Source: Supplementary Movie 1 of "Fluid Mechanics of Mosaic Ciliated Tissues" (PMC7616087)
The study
The authors film multiciliated cells, which are scattered among non-ciliated cells in the skin of wild-type Xenopus laevis embryos (stage 28, treated with 0.01% Tricaine to stop twitching), and combine flow measurements with models of fluid transport.

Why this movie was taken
It appears to belong to the side-view imaging of cilia and the fluid near the skin; the caption gives only the file name. Brightfield, no fluorescent marker, single panel, 63x objective; images were filtered by subtracting their moving average, so the background is flat grey. The fluid carries 0.2-0.5 µm tracer particles. The small black arrows on a grid are presumably velocity vectors from particle image velocimetry; whether they are instantaneous or averaged is not stated. The skin is presumably along the bottom. Acquisition was at 2000 frames per second; playback speed is not given. No clock or scale bar; cilia are about 14.5 µm long. It is unsure whether external flow was applied here.

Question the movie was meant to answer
How do the cilia of a multiciliated cell move, and how does the fluid move around and above them?

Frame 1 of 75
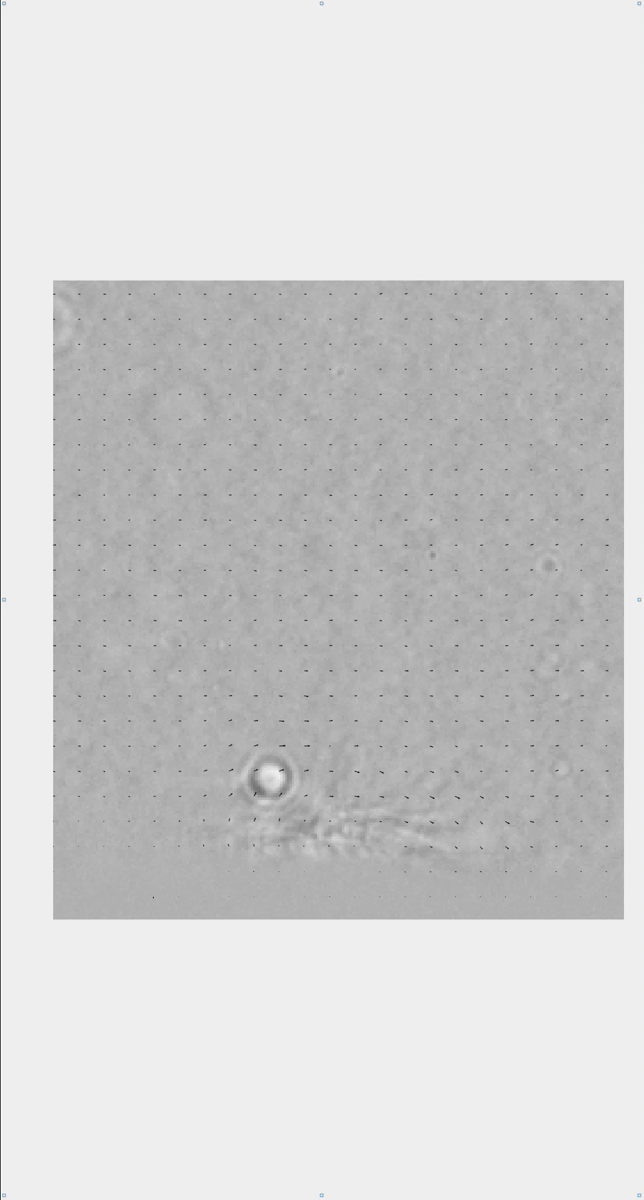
A single multiciliated cell in the embryo's skin is beating at the fluid boundary, next to non-ciliated epidermis that contributes no thrust of its own. Such a cell carries on the order of a hundred or more motile cilia. Axonemal dyneins slide the microtubule doublets to bend each cilium, in an effective stroke with the cilium extended and a recovery stroke swept back nearer the surface. At this scale viscosity dominates and fluid does not coast, so net transport depends on that asymmetry and on basal bodies aligned along the tissue axis. The experiment asks how far one tuft's push reaches above and beyond the cell.

The cilia are active now: subtracting the moving average erases stationary tissue, yet the tuft survives as overlapping streaks. Many shafts lie low and inclined along the skin, with fainter ones more upright, suggesting that different stroke phases coexist. The velocity vectors are longest around the tuft and tilt away from the skin at one end, run parallel above it and tilt back at the other. This arched pattern fits local pumping, probably toward the side where the shafts extend, although the arrowheads are barely resolved. The large round body over the tuft is much bigger than the tracers, probably debris or a shed cell fragment, and may serve as a flow marker.

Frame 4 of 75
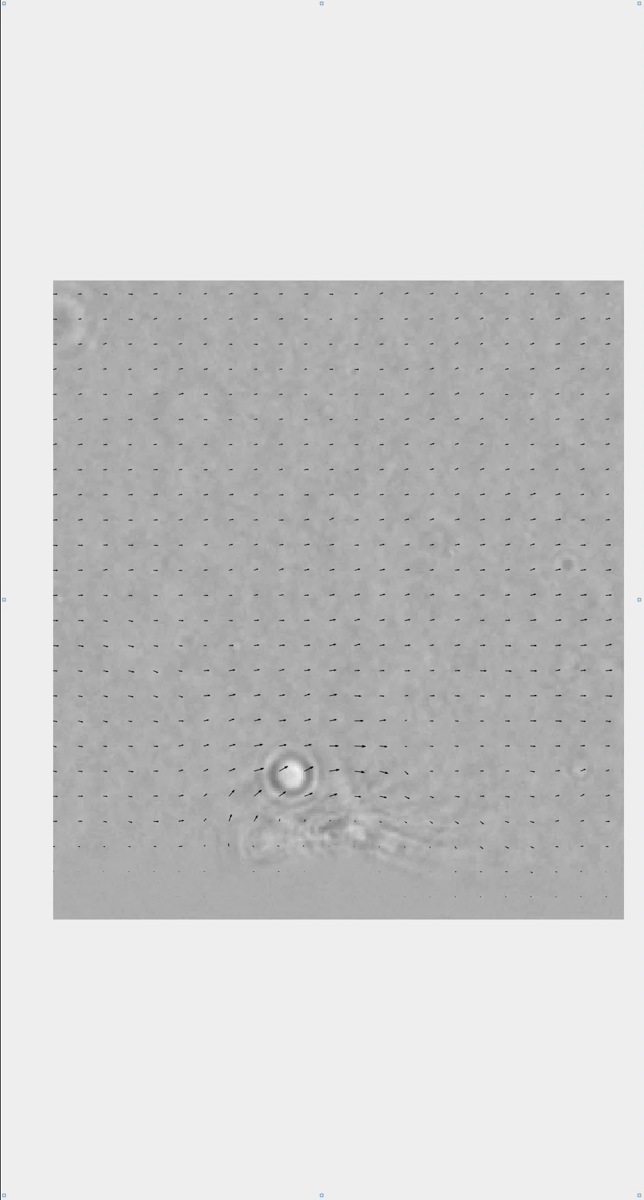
The tuft is driving fluid along the skin toward the side where its shafts extended, confirming the direction only guessed at earlier. The large body over the cell drifts that way and slightly away from the skin, and the velocity vectors rise on the upstream side and dip downstream. The vectors lengthen across the whole field, even far from the cilia, while the particles there do not speed up. That growth is probably a start-up effect of the flow analysis, so it cannot be read as more cilia entering their effective stroke.

The cilia themselves change shape: curved profiles appear at the tuft's upstream edge, a faint upright streak forms mid-tuft, and the long downstream shafts become less distinct. Low profiles at the upstream edge creep against the flow, as cilia in recovery would. This fits mixed stroke phases, but single cilia cannot be identified.

Small particles farther downstream, including one well above the cilia, travel about as far as the large body. One tuft's push should weaken with distance, so neighbouring ciliated cells or an imposed flow may contribute.

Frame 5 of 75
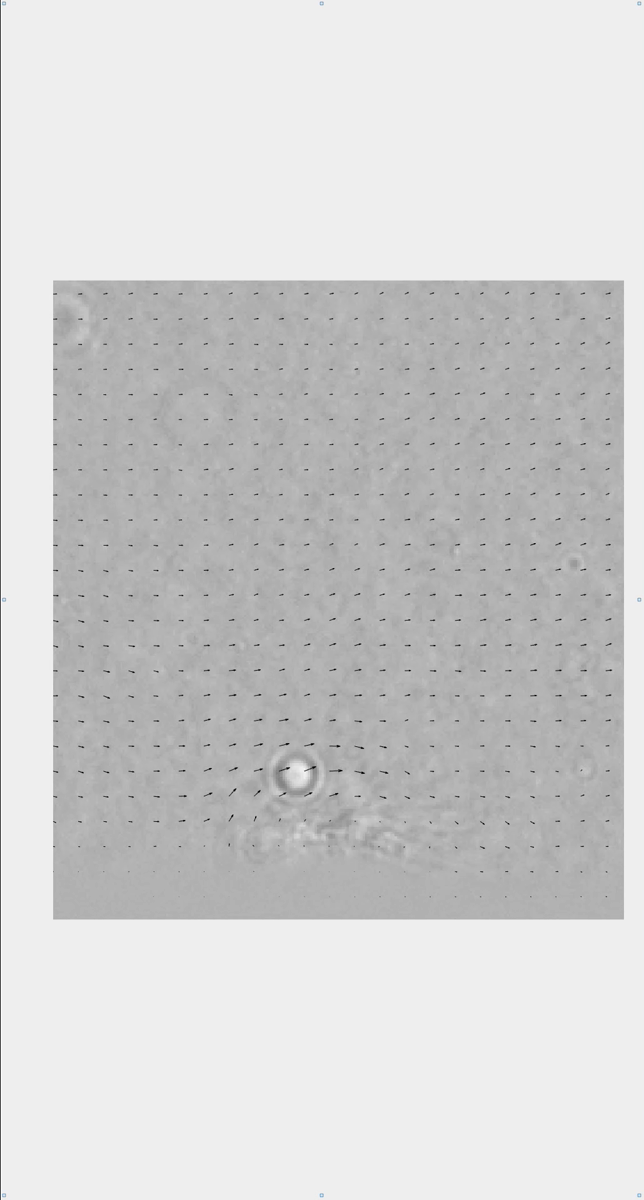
The tuft keeps pumping, but the fluid above it seems to be carried by more than this one cell. The large body next to the cilia moves a little farther downstream, while a small particle well above the tuft and downstream of it travels somewhat farther. A single tuft's push near a no-slip skin should fade with height, so this supports a background stream from many ciliated cells or an imposed flow. It weakens the earlier reading that the body's drift alone showed this tuft driving the fluid.

The tuft's local contribution shows in the arched vectors, still longest just above the cilia and dipping downstream. The body now moves almost parallel to the skin although vectors beside it tilt outward; its size probably averages over the local flow.

Within the tuft, the upright mid-tuft streak is no longer distinct and the overlapping profiles have rearranged, consistent with continued beating. Vectors there stay short, perhaps because opposing strokes cancel or crowded cilia defeat tracking.

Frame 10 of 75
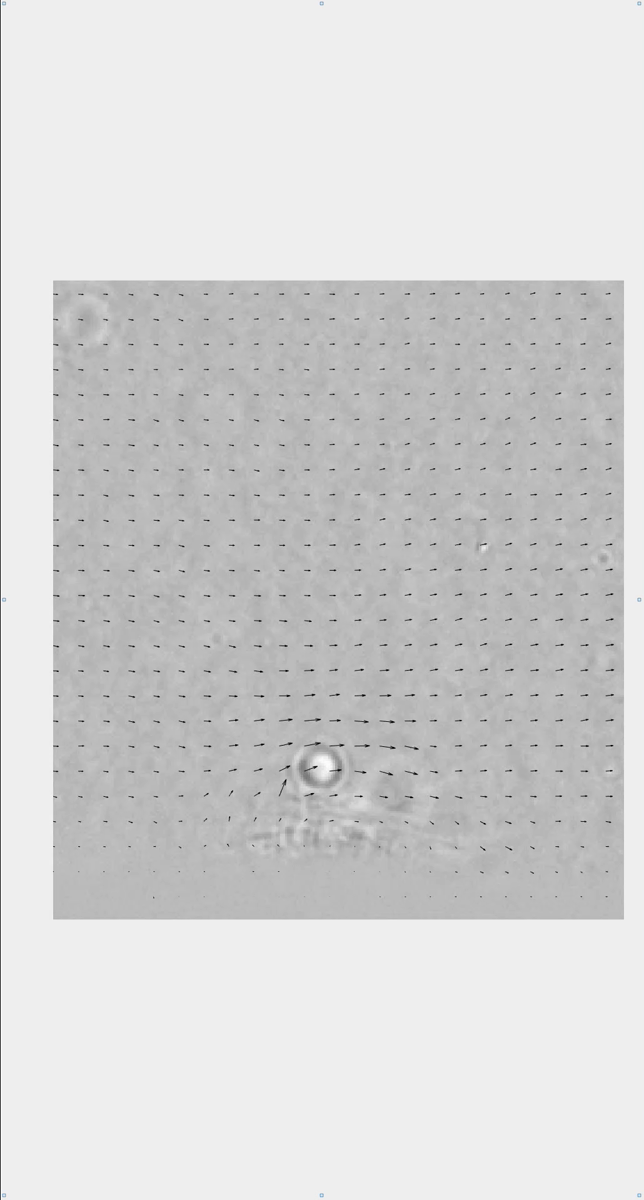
The cell keeps some cilia recovering low at its upstream edge while fluid above the tuft is carried on. Curved profiles next to the skin creep upstream, against the particles above them, as cilia swinging back in recovery would. Over the downstream half, a tall, nearly upright edge with a shadow moves downstream and begins to round into a ring. Extended cilia may contribute to it, but an out-of-focus particle carried by the flow is at least as likely.

The longest vectors, which first rose steeply on the upstream side, come to lie above and downstream of the large body, running parallel to the skin and then dipping toward it. They keep lengthening even far from the cell, where particles hardly change speed, so this shift still includes the start-up of the analysis and does not by itself show a stroke. The single steep vector left beside the body may be a tracking error.

The large body drifts downstream and slightly outward, while small particles downstream, at and well above tuft height, travel slightly farther. This still favours a shared stream, from other ciliated cells or imposed flow, with this tuft's push added.

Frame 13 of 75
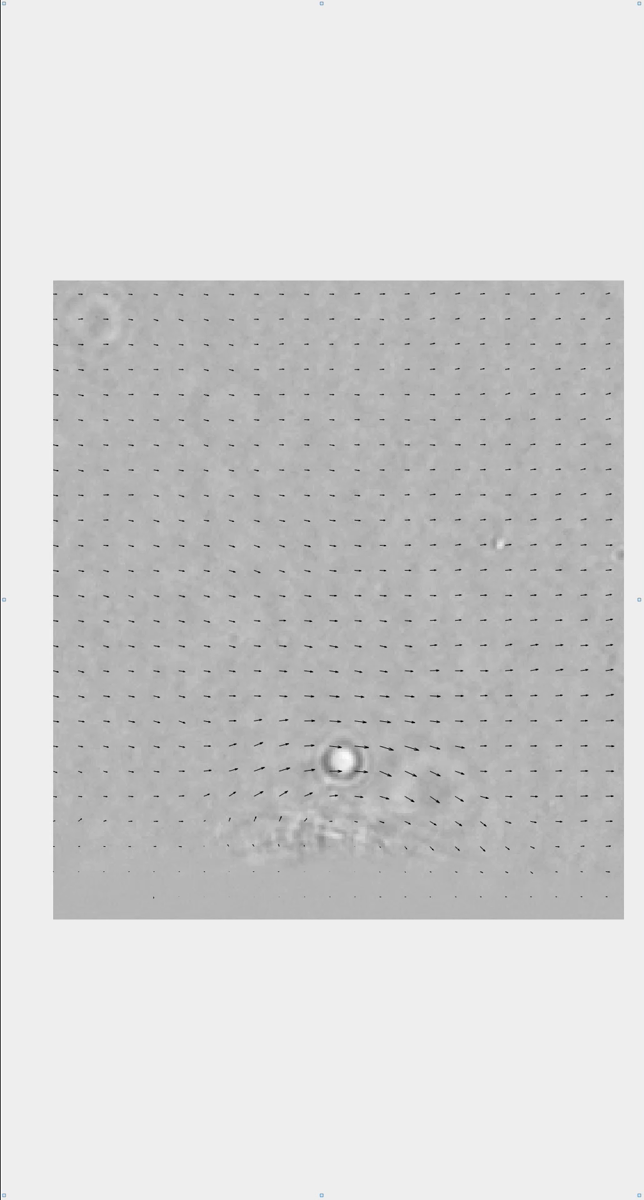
The tuft's push gathers the nearby fluid, which now outpaces the fluid higher up. The large body over the cilia speeds up and keeps moving outward, travelling farther than the small particles above it, while the blurred ring farthest from the skin moves least. Motion therefore fades with height here, favouring ciliary driving over imposed shear, although the ring may lie at another depth. The longest vectors, which ran parallel to the skin above the large body, now dip steeply on its downstream side. Upstream vectors still rise, as incompressible fluid must be drawn in to replace what is pushed forward.

The faint shadow downstream of the body advances faster than the body and becomes rounder, so it is probably an out-of-focus particle riding the fast fluid at tip height, not a group of cilia.

Near the skin, curved profiles spread toward the tuft's upstream edge and creep in that direction, opposite to the particles above. They are probably cilia recovering low, where the no-slip wall limits backflow; vectors there stay short.

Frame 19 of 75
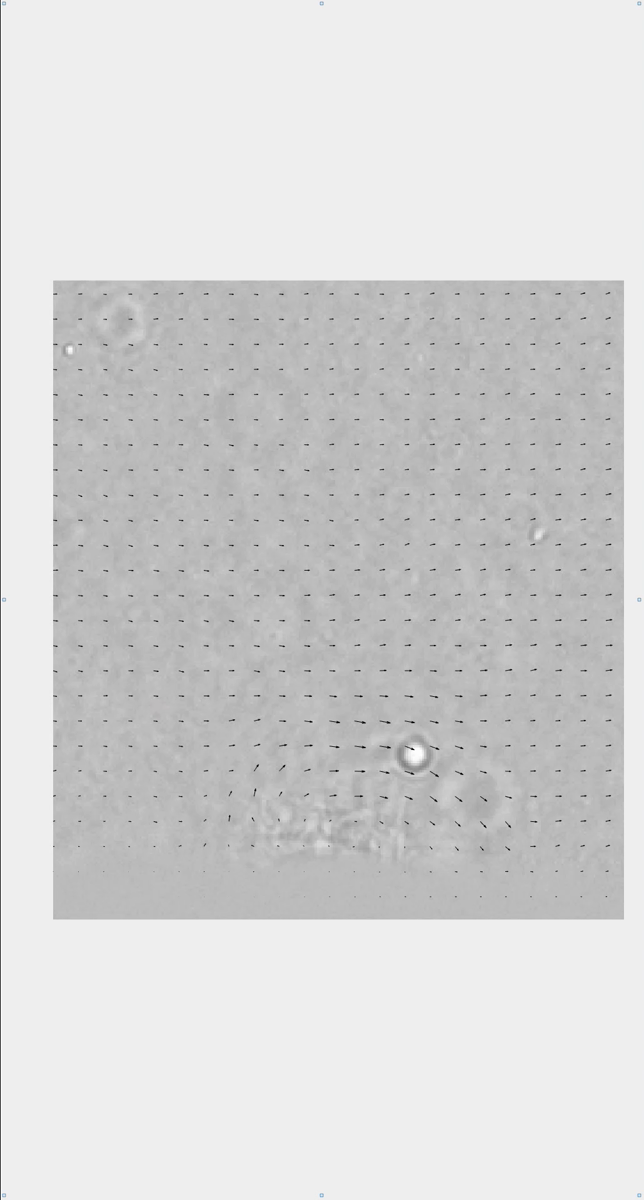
The tuft drives a strong push over its downstream half while other cilia keep recovering at its upstream edge. Upright streaks return in the downstream half, probably cilia in their effective stroke. The large body speeds up markedly as it passes over them, first moving outward and then levelling, consistent with fluid arching over the beating cilia. It travels about twice as far as the small particle higher up and three times as far as the distant ring. The particles well above the cell also speed up by roughly a tenth, so the push reaches them, though a weak background stream remains possible.

The drawn vectors shorten over the same frames, even far above, where the particles are gaining speed. They therefore seem out of step with the fluid visible in the images. Their arch is still a useful map of direction, but their lengthening and shortening cannot time the strokes.

At the upstream edge vectors turn nearly perpendicular to the skin, while low profiles there continue to creep upstream. Cilia in one cell therefore seem offset in phase, some pushing as others recover.

The shadow downstream is now clearly a round ring, drifting downstream and toward the skin.

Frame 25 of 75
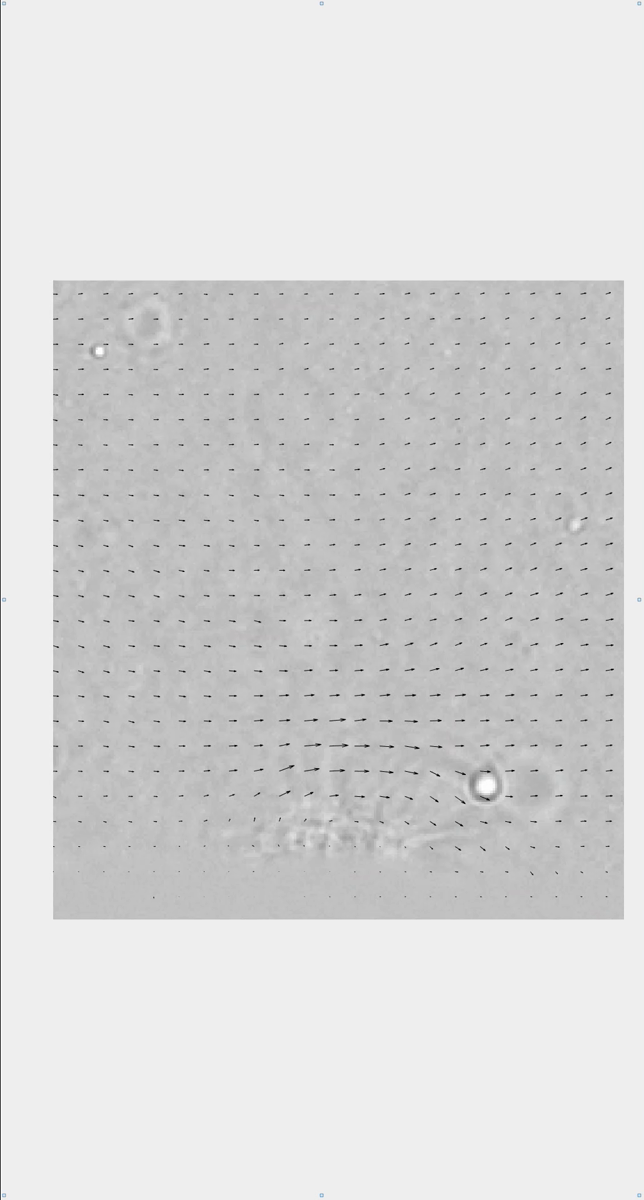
The multiciliated cell is passing the peak of one push, and the fluid it moved turns down beyond the cilia. The large body leaves the tuft and descends toward the skin, still travelling about twice as far as the small particle higher up, which drifts slightly outward. Particles above the cell are fastest early in this interval and then ease a little.

Faint tall profiles appear over mid-tuft late in the interval and begin to tilt downstream, while long shafts reappear lying low past the downstream edge, probably cilia that have finished their sweep. At the upstream edge, low profiles continue to creep against the flow. Cilia finishing, pushing and recovering are therefore present together in one cell.

The drawn vectors at the upstream edge strengthen outward, then swing parallel to the skin and lengthen over mid-tuft. They also lengthen far above, where the particles do not speed up, so this sequence again does not match the timing of the fluid in the images. A weak background stream remains possible beneath the cell's push.

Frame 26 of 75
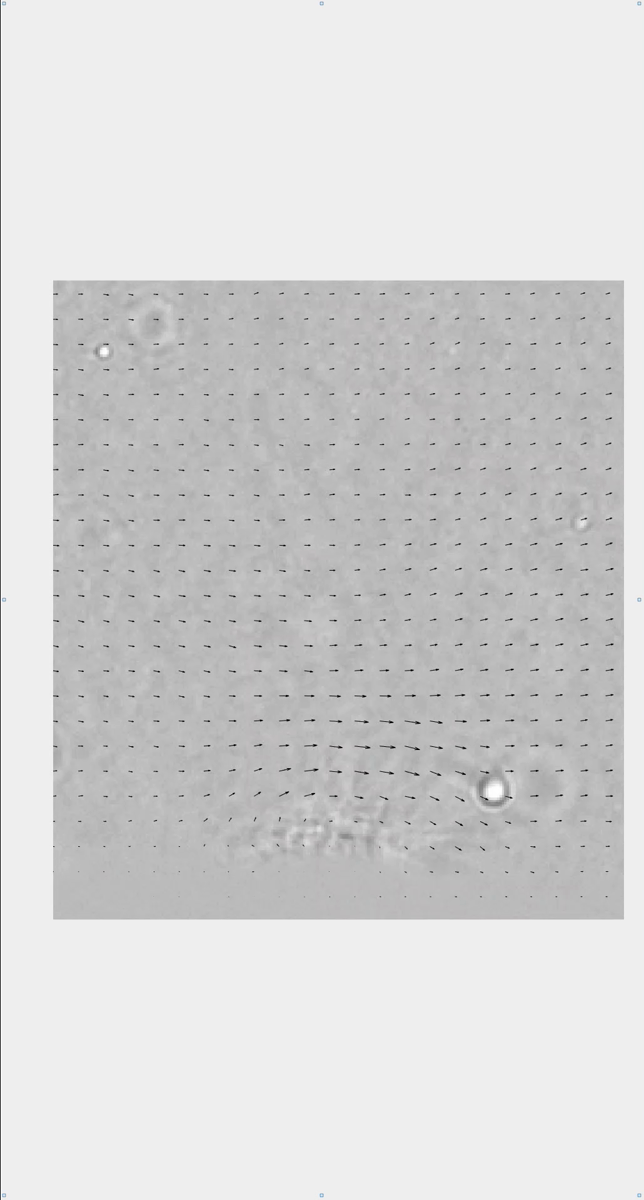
The fluid that the tuft has pushed keeps turning down beyond its downstream edge. The large body sinks toward the skin while a small particle higher up moves outward, so the stream spreads in height. The longest drawn vectors also shift from mid-tuft toward its downstream half and begin to dip, while the steep upstream rise shallows, but their timing is uncertain and one step does not show a stroke.

Faint upright profiles remain in the tuft, probably cilia in their effective stroke, but the long, low shafts past its downstream edge are much less distinct. Those cilia may be entering recovery or leaving focus.

The body still outruns the others. It covers nearly half again as much distance along the skin as the higher particle, which in turn moves slightly farther than the small particle and ring farthest from the skin. Motion therefore still fades with height, as expected for fluid driven from the ciliated surface, although the distant drift leaves room for a broader stream from other ciliated cells or imposed flow.

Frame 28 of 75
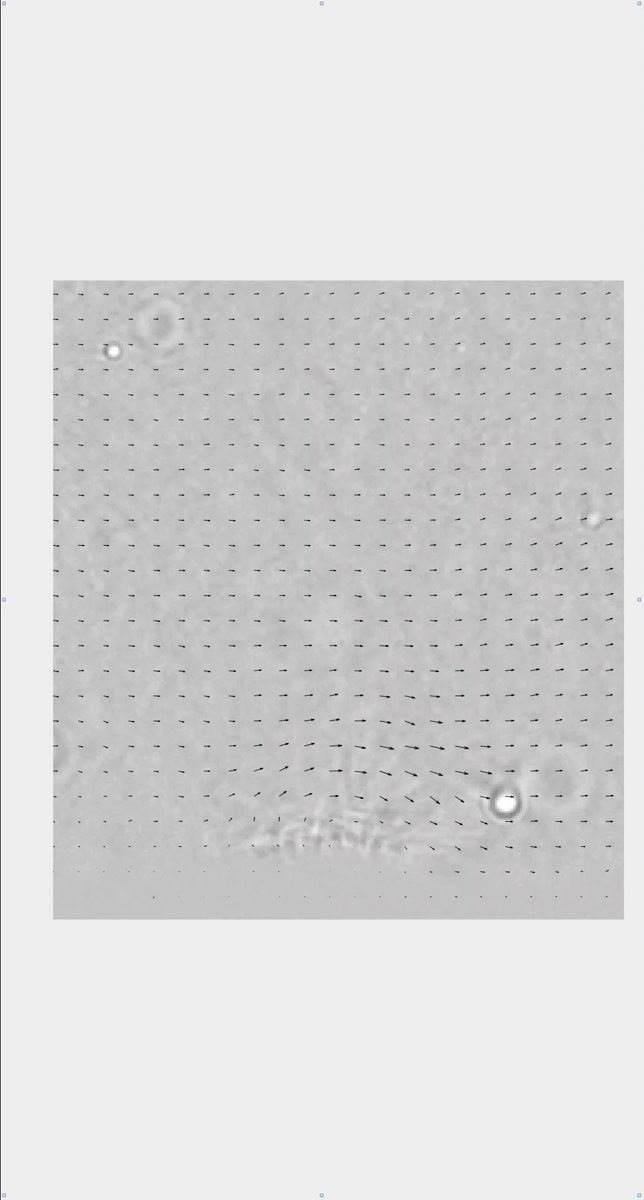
The multiciliated cell's push is ebbing, and the fluid it moved forms a downwash beyond the downstream edge. The large body now moves toward the skin almost as far as along it, while the particle higher up keeps drifting outward. The longest drawn vectors likewise lie lower over the downstream half and dip steeply. Leaning cilia are probably pushing fluid down as well as forward, and their tips now reach less far from the no-slip skin.

Curved profiles near the skin at the upstream edge become clearer and keep creeping upstream, probably cilia recovering low, while a tall, narrow profile still stands over mid-tuft. Faint low shafts also return past the downstream edge, so their earlier fading was more likely blur or focus than a completed recovery.

Along the skin, the body only slightly outpaces the particle higher up but still covers over a third more distance than those farthest from the skin. This is consistent with a local ciliary push added to a broader stream.

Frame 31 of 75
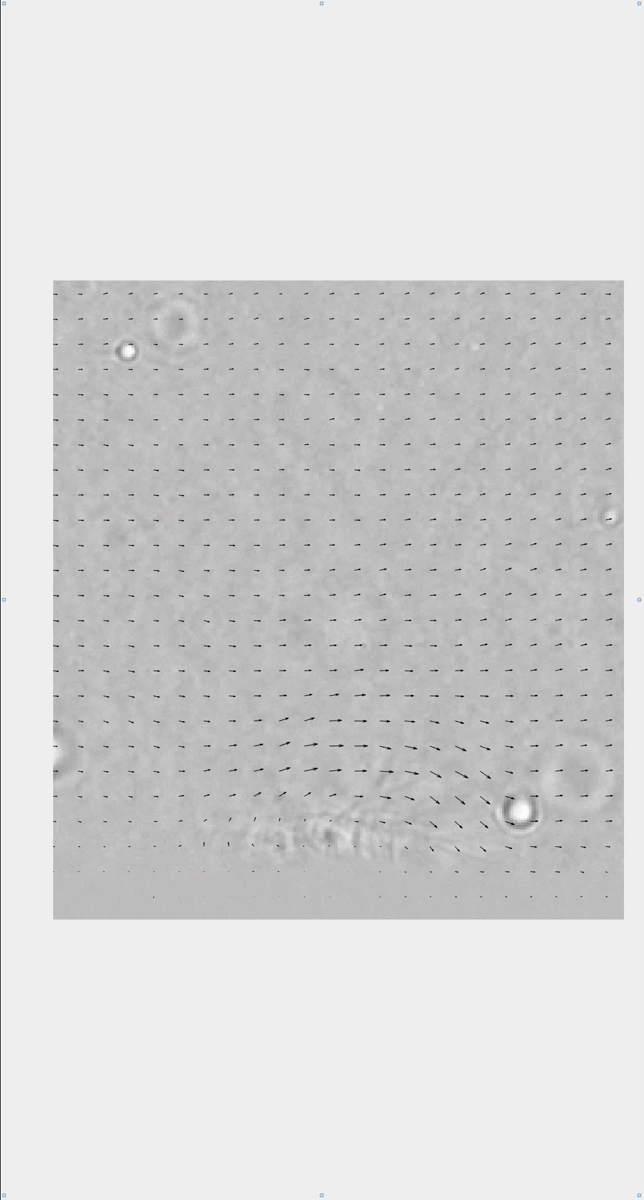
The multiciliated cell is between strong pushes, and the fluid above it is near its slowest for this cycle. Particles and the large body lose speed along the skin. A faint tall profile at mid-tuft stands nearly upright, then leans downstream, probably the last cilia of the sweep. The low shafts past the downstream edge fade again, perhaps into recovery or out of focus.

Near the skin at the upstream edge, curved profiles keep creeping upstream by about 3% of the field's width. Recovery therefore continues while a few cilia finish pushing, which supports phase offsets within the cell.

The drawn vectors near the skin at the downstream end lengthen and dip, and those over the upstream half swing from rising toward parallel. Because the particles are not speeding up, this is not good evidence for a new push.

The large body still sinks, but now moves mainly along the skin. It covers about as much distance as the ring and particle farthest from the skin and less than the one at middle height. Its earlier lead has gone now that it lies beyond the tuft and nearer the no-slip skin, so a broader stream from other ciliated cells or imposed flow may matter more here.

